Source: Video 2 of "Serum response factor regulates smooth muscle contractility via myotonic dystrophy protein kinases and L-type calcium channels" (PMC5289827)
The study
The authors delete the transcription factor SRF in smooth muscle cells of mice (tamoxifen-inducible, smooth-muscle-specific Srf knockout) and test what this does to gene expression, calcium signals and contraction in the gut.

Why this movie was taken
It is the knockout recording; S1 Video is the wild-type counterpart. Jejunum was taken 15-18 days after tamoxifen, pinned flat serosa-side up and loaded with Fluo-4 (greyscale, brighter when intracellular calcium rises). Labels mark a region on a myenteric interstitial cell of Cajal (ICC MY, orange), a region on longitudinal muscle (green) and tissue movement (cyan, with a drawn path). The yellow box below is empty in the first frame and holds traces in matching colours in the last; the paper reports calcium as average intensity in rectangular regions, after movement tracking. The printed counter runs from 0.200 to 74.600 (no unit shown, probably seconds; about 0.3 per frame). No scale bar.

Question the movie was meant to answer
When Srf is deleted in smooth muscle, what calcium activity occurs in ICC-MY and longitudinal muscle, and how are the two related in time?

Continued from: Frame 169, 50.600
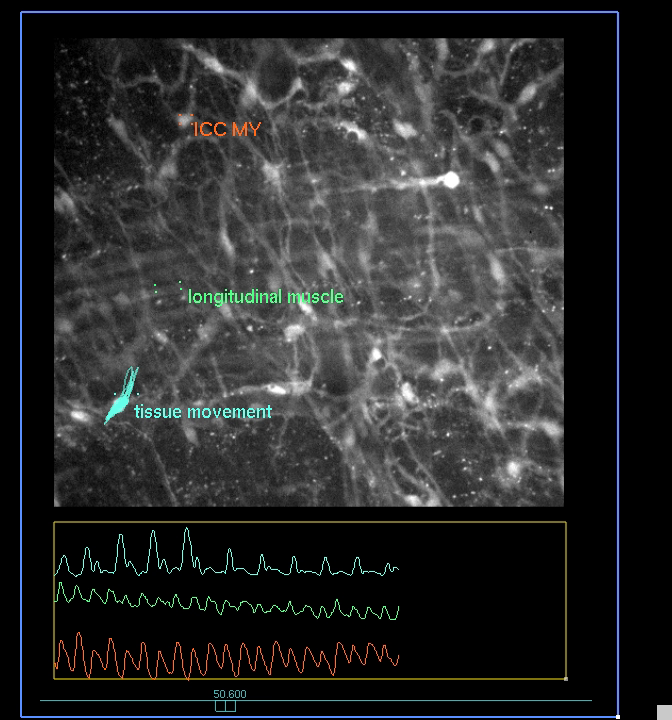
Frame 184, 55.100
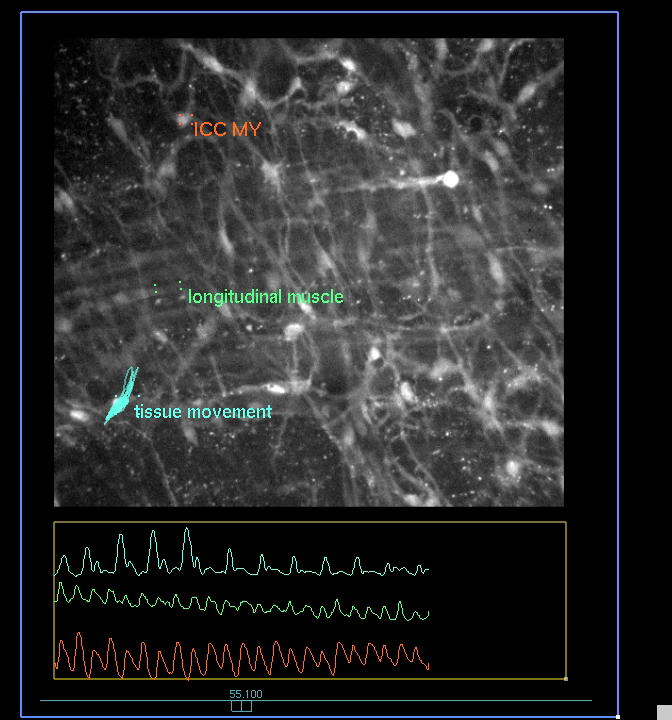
The ICC-MY pacemaker fires beats twenty-two and twenty-three on schedule and begins a twenty-fourth, while the wall's oblique odd-beat movement stays weak. The network fades from clock 51.2, is dark at 52.1, relit at 53.0 and dark again by 54.2. By 55.1 it is sharply lit across the field, slightly before the marked ICC body.

The marked muscle trace gives a large transient on beat twenty-two, near 50.8, with almost no movement after it. The bands around it gain little more than their gaps, so a sharp, in-focus network probably contributes. The smaller twenty-third transient, near 53.3, is followed about 0.4 later by a movement about as weak as the last.

A fibre between the marked ICC and marked muscle flashes near 53.3, with the network lit, after skipping the beat before, so its coupling to the pacemaker remains intermittent.

Movement is weak without any loss of pacemaker rhythm, which places the change downstream of the ICC network, in the contracting layer or its drive. Rundown in the dish is possible, and this recording alone cannot assign it to SRF loss.

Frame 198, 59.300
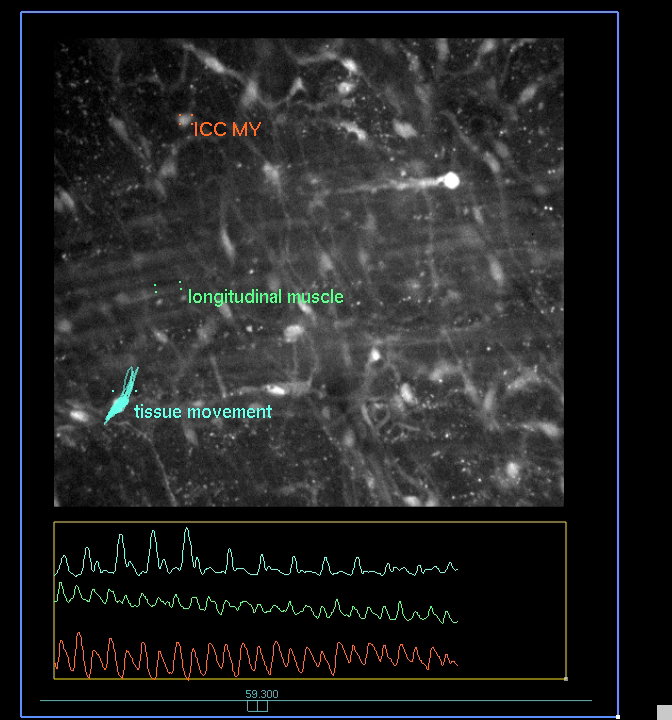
The ICC-MY pacemaker fires beats twenty-four and twenty-five on schedule, and the wall's weak oblique movement again follows only the odd beat. The network lit at clock 55.1 is fading by 55.7, dark by 57.2, lit again near 57.5 and dark again at 59.3 with sharp puncta, so the pacemaker is between firings.

The marked muscle region brightens once per beat, with or just before the marked ICC, by about as much as nearby gaps. The twenty-fourth beat draws only a trace of movement, whereas the twenty-fifth is followed about 0.5 later, near 58.2, by a movement at least as large as the last two. The decline has therefore levelled off for now, and the alternate-beat response survives at low strength.

The marked ICC's twenty-fifth transient is among its smallest so far, although the network as a whole brightens as usual. Puncta blur at 57.8 as the wall begins to move, so focus probably trims it. This one ICC signal is a poor guide both to the network and to wall movement.

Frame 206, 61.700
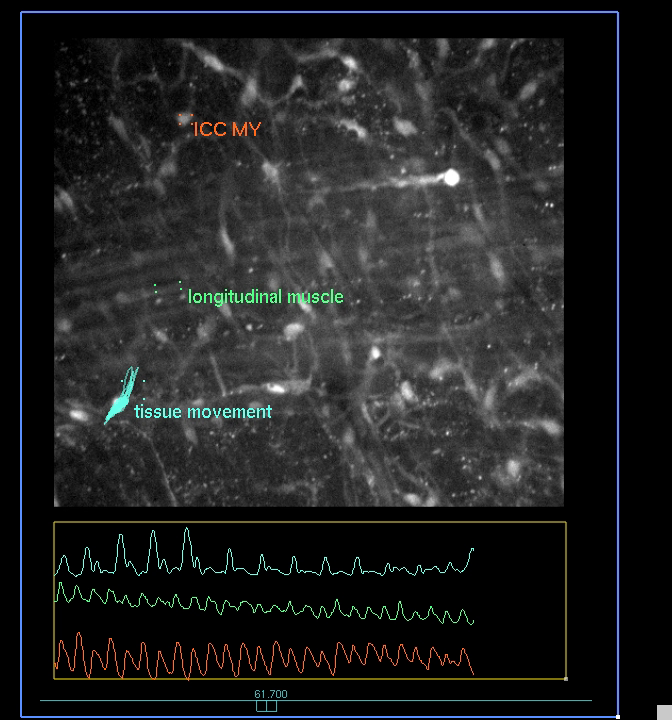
The ICC-MY pacemaker fires its twenty-sixth beat on schedule, and the wall answers with a large, late movement, so its ability to contract had not been lost. The network lights across the field at clock 59.6, fades through 60.5 and is dark by 60.8. The marked ICC and marked muscle peak near 60, with an ordinary muscle transient. Movement then climbs to about 61.5, roughly 1.5 after calcium.

This is the same movement that followed beats two to eight: late, on an even beat, and directed mostly across the longitudinal fibres, opposite to the oblique odd-beat movements. Its return after a long absence suggests a separate contractor, probably circular muscle or neighbouring wall, that is recruited intermittently. The weakening odd-beat movements therefore need not report rundown of the whole wall.

The marked ICC also falls to its deepest minimum in many beats while the tissue is displaced, as it did during the early large movements, so displacement probably exaggerates these troughs.

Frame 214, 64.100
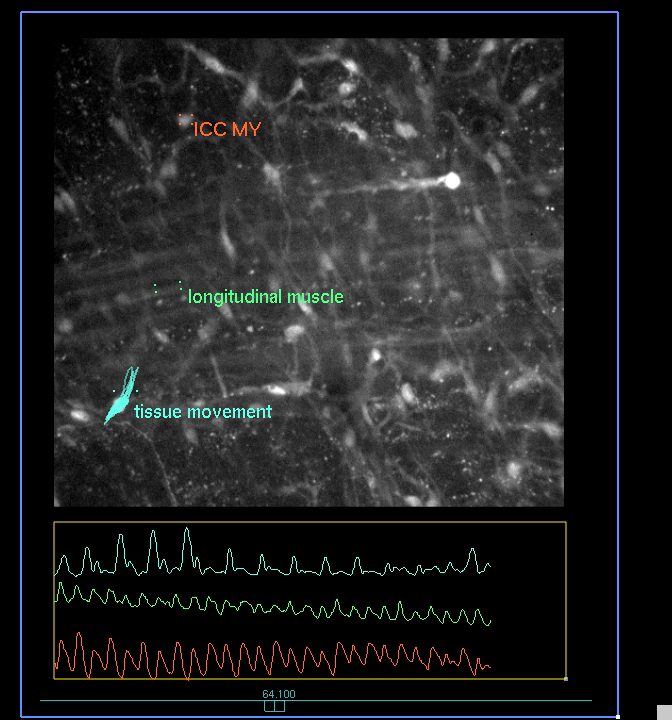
The ICC-MY pacemaker fires its twenty-seventh beat on schedule just as the wall relaxes from its large movement, so that contraction neither delayed nor blocked the next wave. The network lights across the field at clock 62.0, 2.4 after its last firing, fades through 62.9 and stays dark from 63.2 to 64.1.

The marked muscle region rises near 62.4, together with the marked ICC. The wall swings past rest in the oblique odd-beat direction near 62.6, then rebounds as a low hump near 63.8 in the opposite direction. The distance trace hides the first swing, so the odd-beat response was not skipped; it was weak and ran into the relaxation.

A fibre between the marked ICC and marked muscle flashes near 62.0, with the network's onset.

The marked ICC's transient is again among its weakest straight after a large movement, and puncta blur at 62.6, so displaced focus probably contributes. Its following trough is shallower with the wall nearly at rest, supporting the view that displacement deepened the previous one.

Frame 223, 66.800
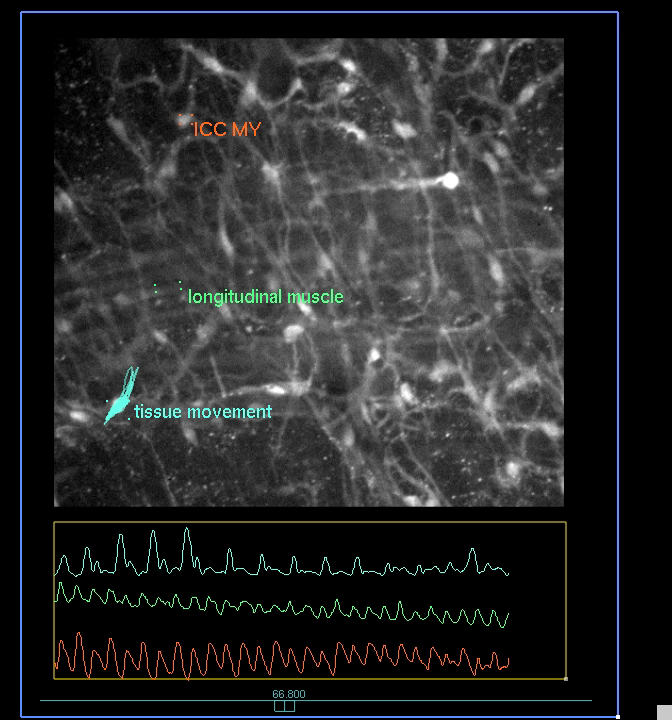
The ICC-MY pacemaker fires its twenty-eighth beat on schedule and starts the next, while the wall stays nearly still, as on most recent even beats. The network lights across the field at clock 64.4, fades through 65.0, is dark from 65.6 to 66.2 and is relit by 66.8, 2.4 after its last firing.

The marked muscle region rises as usual near 64.6, together with the marked ICC, yet movement stays low and sinks back to baseline. The large crosswise movement after beat twenty-six is not repeated two beats later, so it came back as a single event. Recovery over two cycles is therefore not enough to produce it; how strongly or synchronously a slow wave recruits that contractor probably matters too.

The marked ICC transient is still small without a large movement just before it, so slow focus drift or weaker calcium release in that cell may contribute. By 66.8 the marked muscle is nearly at its usual peak while the marked ICC is still rising. This fits muscle-region light following the whole network, with the marked ICC body trailing slightly.

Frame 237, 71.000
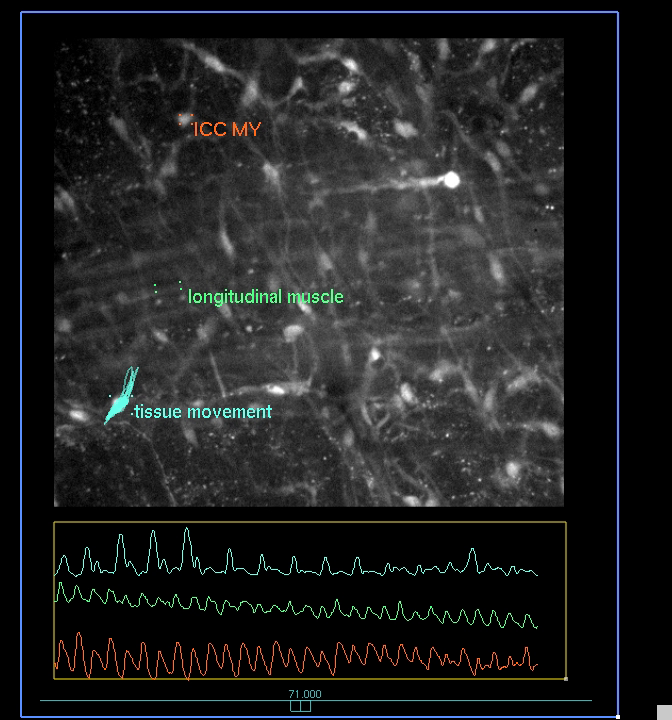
The ICC-MY pacemaker completes beat twenty-nine and fires beat thirty on schedule, and only the odd beat moves the wall, weakly. The network fades from clock 67.4, is dark at 68.3, relights by 68.9, stays lit at 69.5 and is dark again by 71.0. Movement makes one low hump near 67.4, about 0.5 after the twenty-ninth calcium peak, in the oblique odd-beat direction, and little after the thirtieth.

The marked muscle region gives two similar rises, the second with the marked ICC near 69.4. That ICC transient is clearly larger than the previous three while the network's brightening is steady, so shifting focus on that cell fits best; puncta blur at 67.4.

A muscle band below the bright-ended cell stands out at 68.3 but less at 71.0, though the network is dark both times. Lost network glow alone does not explain this. Single fibres have flashed at other phases of the cycle before, so this is probably another muscle cell firing out of step. A second fibre, between the marked ICC and marked muscle, flashes near 69.2, close to the network's firing.

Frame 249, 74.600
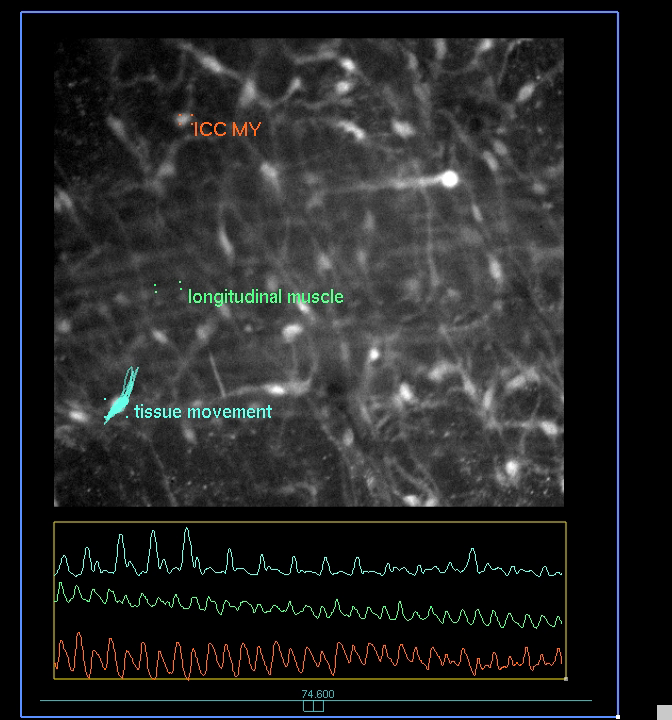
The ICC-MY pacemaker fires its thirty-first and thirty-second beats on schedule, so its rhythm lasts the whole recording. The network is lit at clock 71.6, dark with sharp puncta from 72.8 to 73.4, relit at 74.0 and fading by 74.6. The whole field is by now about a fifth dimmer than at the start, mostly bleaching or slow focus drift, which accounts for the sinking muscle baseline.

Only the thirty-first beat has a clear movement, a low hump near 72.1 in the oblique direction, about 4.7 after the last, so this response followed odd beats to the end.

Fibres below the bright-ended cell brighten to a peak near 73.1, while the network is dark and puncta are sharp, then fade by 73.4. This is muscle calcium out of step with the pacemaker.

Overall, ICC-MY rhythm survives Srf deletion in muscle, while longitudinal fibres flash singly and are not locked to it. In the wild-type recording the muscle bands brighten strongly together on every pacemaker beat, about 2.5 apart, far more than the gaps between them. The marked muscle's one-to-one trace here is therefore mostly network light, and pacemaker-to-muscle coupling looks impaired.

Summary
ICC-MY act as a pacemaker between the muscle layers. In normal gut, their calcium release drives slow waves that open L-type channels in muscle. Here the network fired 32 times, about every 2.35 counter units, without a missed beat (lit at 39.2, dark at 20.0 and 59.3). It lit across the whole field within one 0.3-unit sample, so no direction of spread could be resolved; the marked ICC body rose slightly later.

Longitudinal muscle bands did not brighten as a sheet with each beat. Near the marked region they gained little more than the gaps between them. Single fibres flashed at their own times instead, for example at 14.3, 28.7 and 31.7.

The wall moved in two opposite ways, which the movement trace hides because it behaves as unsigned distance. A small oblique movement followed every odd beat by about 0.5, strongest at 26.0 and weaker after about 48. A larger movement, mostly across the longitudinal fibres and about 1.5 after calcium, followed beats two, four, six, eight and twenty-six (near 5, 10, 14.7, 19.6 and 61.5).

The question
Answered in part. After Srf deletion in smooth muscle, ICC-MY keep firing rhythmic, network-wide calcium transients. Earlier work found no clear change in ICC-MY of these knockouts 21 days after tamoxifen, while muscle was disorganised (PMC4720888). The marked muscle trace rises once per ICC beat, but this is mostly shared network light: its rise is about 14%, against 24% for the whole field. In the wild-type recording the marked muscle rises about 65%, against 23% for the field, and its bands light together on all 30 beats, about 2.5 apart. Pacemaker rate is thus similar, but knockout muscle no longer follows it as a sheet.

This fits failed or weakened pacemaker-to-muscle coupling. The movie cannot say whether the slow wave, L-type channels, cell-to-cell coupling or dye loading is responsible. There is one field per genotype, and focal plane and display scaling may differ. A small muscle transient hidden in the network glow is not excluded.

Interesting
1. Single muscle fibres fire out of step with the pacemaker. One below the bright-ended cell flashes about every 2 units early on, against 2.4 for the network; another, between the marked regions, flashes about 15 times in 32 beats, more often just after the network lights. Wall movement keeps the pacemaker's time, so it cannot produce the 2-unit rhythm. Confidence is good that the flashes are real, lower that they are spontaneous action potentials. Test: a muscle-specific calcium indicator with membrane voltage, with and without nifedipine, in both genotypes.

2. The oblique movement follows only odd beats, from the first to the thirty-first, although the network fires almost equally each time. In the wild-type trace the tissue moves on every beat. A contractor that recovers over two cycles, or one with half the pacemaker rate, could explain it. I am confident of the pattern, not the cause. Test: pace at different intervals while imaging both muscle layers.

3. The large, late movements run the opposite way, come only on even beats, stop after beat eight and return once. Their direction suggests circular muscle or neighbouring wall. Confidence is moderate. Test: map wall strain over a wider field and repeat with the layers separated.

